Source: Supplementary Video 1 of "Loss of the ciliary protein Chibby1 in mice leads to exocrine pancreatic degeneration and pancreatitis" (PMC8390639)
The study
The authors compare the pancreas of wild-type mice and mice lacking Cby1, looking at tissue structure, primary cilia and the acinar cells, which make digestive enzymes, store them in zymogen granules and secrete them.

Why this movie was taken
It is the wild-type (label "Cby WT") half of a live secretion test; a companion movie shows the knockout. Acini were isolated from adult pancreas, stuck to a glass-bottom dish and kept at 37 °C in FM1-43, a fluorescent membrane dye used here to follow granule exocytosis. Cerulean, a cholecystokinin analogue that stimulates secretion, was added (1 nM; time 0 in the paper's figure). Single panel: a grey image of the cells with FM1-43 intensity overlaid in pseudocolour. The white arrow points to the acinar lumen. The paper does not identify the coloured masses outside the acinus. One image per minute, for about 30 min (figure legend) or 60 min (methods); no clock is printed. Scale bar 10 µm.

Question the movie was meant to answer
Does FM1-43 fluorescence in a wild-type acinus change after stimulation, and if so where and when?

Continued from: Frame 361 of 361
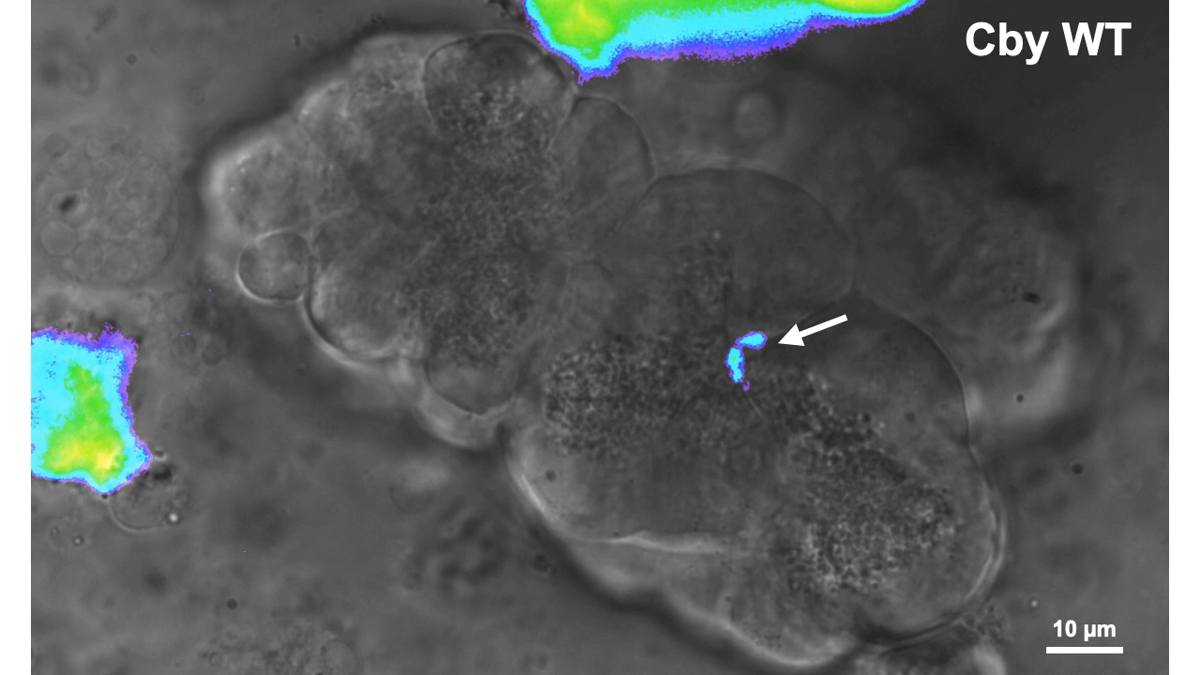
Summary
Pancreatic acinar cells store digestive enzymes in zymogen granules beneath an apical membrane facing a shared lumen. Cerulean should raise calcium and drive granule fusion there, exposing new membrane to FM1-43. The file holds 37 different images, each shown for ten frames, so at one image per minute it spans 0–36 min. The lumen by the arrow was almost unlabelled at 0 min. A spot appeared by 1 min and was about 2.5 µm wide at 2 min (frame 21). It paused until 5 min, then grew to about 8 µm² by 7 min (frame 71), gained a side arm at 9 min and doubled in area by 11 min (frame 111). It reached its maximum, about 28 µm², at 26 min (frame 261). Part of the later gain came in two jumps, at 19 and 26 min, that the outside masses shared. Signal held until about 30 min (frame 301) and then fell, leaving about 19 µm² at 36 min as the tissue drifted out of focus. Label never visibly entered the apical cytoplasm, and most granule fields stayed packed, so any release was probably small. Basal blebs swelled and collapsed with little or no label. The unidentified outside masses brightened until about 10–12 min and became bridged late.

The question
Yes, FM1-43 fluorescence changes: it rises at the apical lumen by the arrow and at no other clear site within the acinus, starting within about a minute of the first image. Over the first 5 min the lumen and the outside masses brighten together, which fits dye loading. Between about 6 and 16 min the lumen gains far more than they do, and this is the best evidence for local granule fusion. In the companion knockout movie no signal passes the display threshold at the arrowed lumen or elsewhere in the acinus over 36 min. That contrast fits secretion in the wild type, but the two display ranges and dye access may differ, and the labelled mass beside the knockout acinus does not build up as the wild-type ones do. Attribution to stimulated exocytosis is therefore only partly supported: there is no pre-stimulation or unstimulated record, slow dye entry remains possible, and no single granule fusion is resolved. One acinus also cannot represent the genotype.

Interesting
First, only one lumen lights up although several granule fields share the cluster, and its rise lasts about 25 min, whereas other work sees fusion within seconds of a calcium spike (PMC3355174). Secretory sites may differ in responsiveness or dye access, or other lumens may lie out of focus; the slow rise could be repeated fusion or slow dye entry. Confidence is low; z-stacks with calcium imaging and an inert extracellular dye would separate these.

Second, basal blebs, present from frame 1, merge or swell to about 8 µm, collapse near 21 min, and form again, reaching about 9 µm by the end. Similar rounded protrusions appear on the knockout acinus from about 20 min, so they do not look specific to genotype. Isolation damage could weaken the cortex; high cholecystokinin doses have also been linked to basolateral blebs, proposed to act through PKCα and RhoA (PMC3679036), and 1 nM of an analogue may reach that range. I am fairly confident of blebbing, not its cause. Unstimulated acini, a dose series and actin and viability markers would test it.

Third, luminal label fades late without visible cytoplasmic vesicles. Focus drift is the leading explanation, because nearby granules blur and a probable nucleus reverses contrast over the same minutes, but membrane retrieval or bleaching could contribute. Unthresholded z-stacks, a bleaching control and dynamin inhibition would help; failure to fade when dynamin is blocked would support retrieval.

